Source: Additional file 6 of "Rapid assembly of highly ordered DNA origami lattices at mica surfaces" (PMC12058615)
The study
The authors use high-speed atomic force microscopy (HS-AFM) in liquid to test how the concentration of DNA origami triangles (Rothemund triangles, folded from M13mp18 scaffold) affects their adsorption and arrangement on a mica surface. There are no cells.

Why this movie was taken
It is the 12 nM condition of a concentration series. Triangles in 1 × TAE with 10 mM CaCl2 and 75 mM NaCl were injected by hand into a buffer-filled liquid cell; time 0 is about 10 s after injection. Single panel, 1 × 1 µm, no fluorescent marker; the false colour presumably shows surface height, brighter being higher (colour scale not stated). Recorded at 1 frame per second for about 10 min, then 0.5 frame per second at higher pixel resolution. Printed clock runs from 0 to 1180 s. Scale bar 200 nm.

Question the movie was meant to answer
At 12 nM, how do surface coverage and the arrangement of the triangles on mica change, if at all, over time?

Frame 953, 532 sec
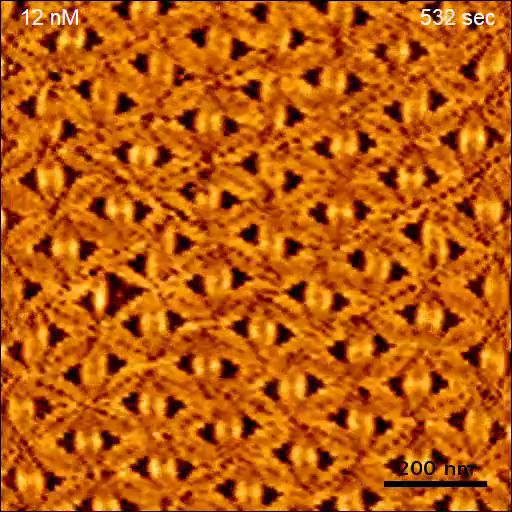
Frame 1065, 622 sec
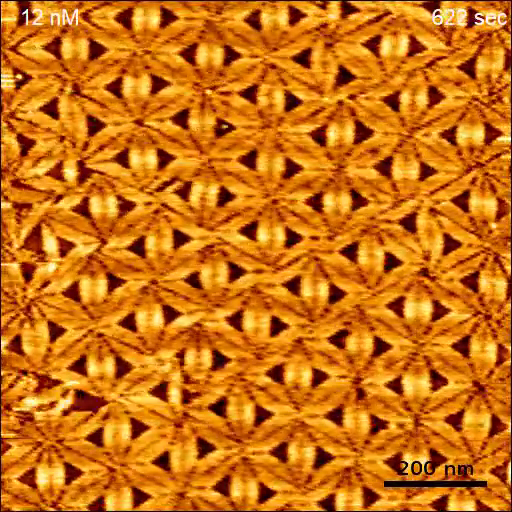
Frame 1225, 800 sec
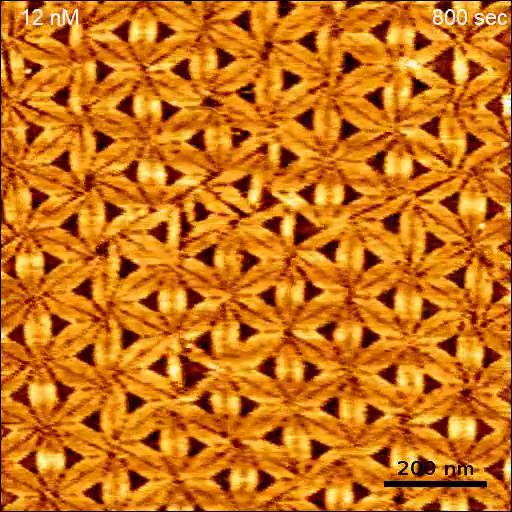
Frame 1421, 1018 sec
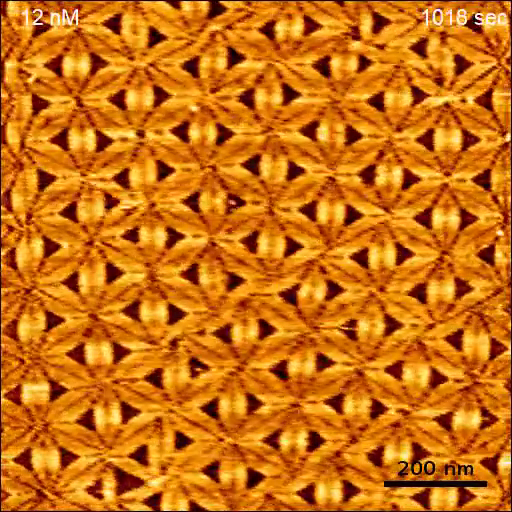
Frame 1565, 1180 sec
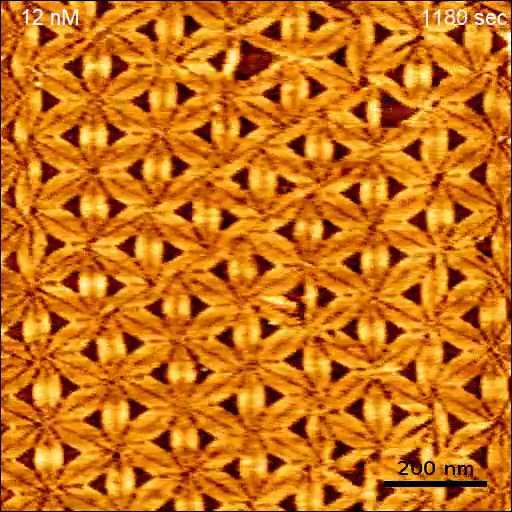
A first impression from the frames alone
Late vacancies mostly remove the same partner of a pair. Seen in the sampled frames: after about 578 s the surviving bright side usually lies to the left of the gap, so the right-hand partner is missing (680 s, both gaps at 730 s, two of three at 800 s, 882, 932 and both at 1180 s). The opposite case is clear only at upper right at 800 s. Earlier gaps look mixed: left-hand partner missing at 300, 425 and 551 s, right-hand at 275, 472 and 532 s. The two partners are equivalent by a half-turn, so equilibrium desorption should not prefer one. Inference: lateral tip force along the fast-scan axis may eject one orientation more easily. The sample is small.

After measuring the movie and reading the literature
Late lattice gaps lean weakly towards one orientation
In a packed sheet of DNA triangles imaged by a fast AFM tip, 40 of 61 late gaps lacked the right-hand triangle of a pair, but the change from the earlier period is not significant, four sister movies support it only weakly, and its cause was not tested.

Once the triangles have packed into a sheet, single ones drop out and the holes refill. Each lattice pair holds a left- and a right-pointing triangle, equivalent by a half-turn. The first reader noticed that after about 578 s the right-hand one was usually missing, and suspected the tip.

The decisive tests, reversing the scan, rotating the sample or changing the force, cannot be run on these files, and the test that can be run, late against early, is not significant in the main movie (p=0.087) or in the other movies alone (p=0.11 to 0.35).

What is seen: the gaps are genuine. Averaging clear examples gives a complete triangular hole beside the bright edge of the remaining partner. I pooled candidates from two detectors, flipped them at random and scored them. In the late period 40 of 61 vacancies lack the right-hand triangle (p=0.020), against 16 of 34 earlier. Counting each lattice site once gives 31 of 49 (p=0.085), and the last third is 9:10. The sampled stills gave about 8:1, so they exaggerated a count nearer 2:1.

The four other concentrations are the independent check. With the template all four lean right, 75:49 (p=0.024), but by site p=0.09, and stricter thresholds lose it. With the depth detector three of four lean right, 73:58 (p=0.22). Their lean sits in the last third (33:12), whereas the main movie's has gone by then. Pooling all five gives 115:70 late and 57:57 in early full lattices, but that pool includes the movie that suggested the idea. Incomplete 4 nM lattices lean significantly the other way. Ordinary holes of both kinds look alike, so a plain imaging shadow is unlikely.

The proposed trigger is doubtful. Methods give 200 lines at 1 frame per second, then 400 at 0.5: the line rate is 200 Hz in both. Set point and trace direction at the switch are not stated. Lateral tip force is a published suggestion for protein dissociation on DNA origami. Triangular holes are visible in Figure S4 too, made without continuous scanning.

The source paper discusses desorption, refilling and tip influence, but no text or figure viewed counts vacancies by orientation. The papers found do not either.

Verdict: a modest lean is present in these counts. Chance, repeat sites and selective sampling explain it about as well as anything (50%); a tip effect is possible (35%) and untested.

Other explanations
1. Tip or scan effect on one orientation (about 35%). Needed test: reverse the recorded trace, rotate the sample or vary the force; none can be run on these files. For: the lean is tied to image axes in separate samples; lateral force on rising slopes is suggested for HS-AFM dissociation of streptavidin from DNA origami. Against: 200 lines at 1 fps and 400 lines at 0.5 fps are the same 200 Hz, so the tip was not slower along the line and lines per second are unchanged; opposite time courses; triangular holes are also visible in Figure S4, made without continuous scanning, so vacancies do not need it.

2. Detection or lifetime asymmetry: one kind is easier to catch in thinned frames (about 10%). For: right-missing events last longer at 10 nM (3.83 v 2.05 kept frames) and slightly in the main movie (1.91 v 1.64). Against: reversed at 4 nM (2.79 v 4.43); ordinary holes look alike.

3. A real binding difference from mica direction or adsorbed face (about 5%). For: lattices in all movies are similarly aligned with the image. Against: early counts even; ideal partners are related by a half-turn.

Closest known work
Nearest: PMC7496922 (opened by keyword): the HS-AFM tip dissociates streptavidin from biotin on DNA origami, depends more on line rate than set point, lateral force suggested. Same kind of possible cause; different object. Left as new, if real: a preference for one of two equivalent orientations in a lattice; the passages read do not report one.

PMC12058615 (opened; source): same movies; desorption, refilling and tip influence discussed; no orientation count.

PMC9853508 (opened by keyword): review of lattice dynamics, annealing of defects, stimulated desorption; no orientation preference in the passages read.

PMC8252642 (opened by keyword: tip, scan direction, vacanc; no match).

PMC12643347 (search abstract only): adsorption face of chiral origami on mica; not vacancies.

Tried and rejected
- Depth threshold alone for sidedness: it also picks up small ordinary holes and partial events; kept only as a second detector with template siding.
- First five-movie run gave no output; rerun at half resolution.
- 4 nM early counts lean left (172:223 at NCC 0.50, p=0.012; 53:80, p=0.024; 9:23, p=0.020). The lattice was incomplete, so I did not use them as a control, but they show that significant imbalances the other way also occur.
- Ordinary-hole asymmetry as the cause: rejected.
- Onset at the scan-mode change: not supported by the opposite time courses.
- Not run: gaps cut off mid-scan as a test of tip removal, because frames are thinned and the slow-scan direction is unknown; siding of holes in S4, because of resolution.

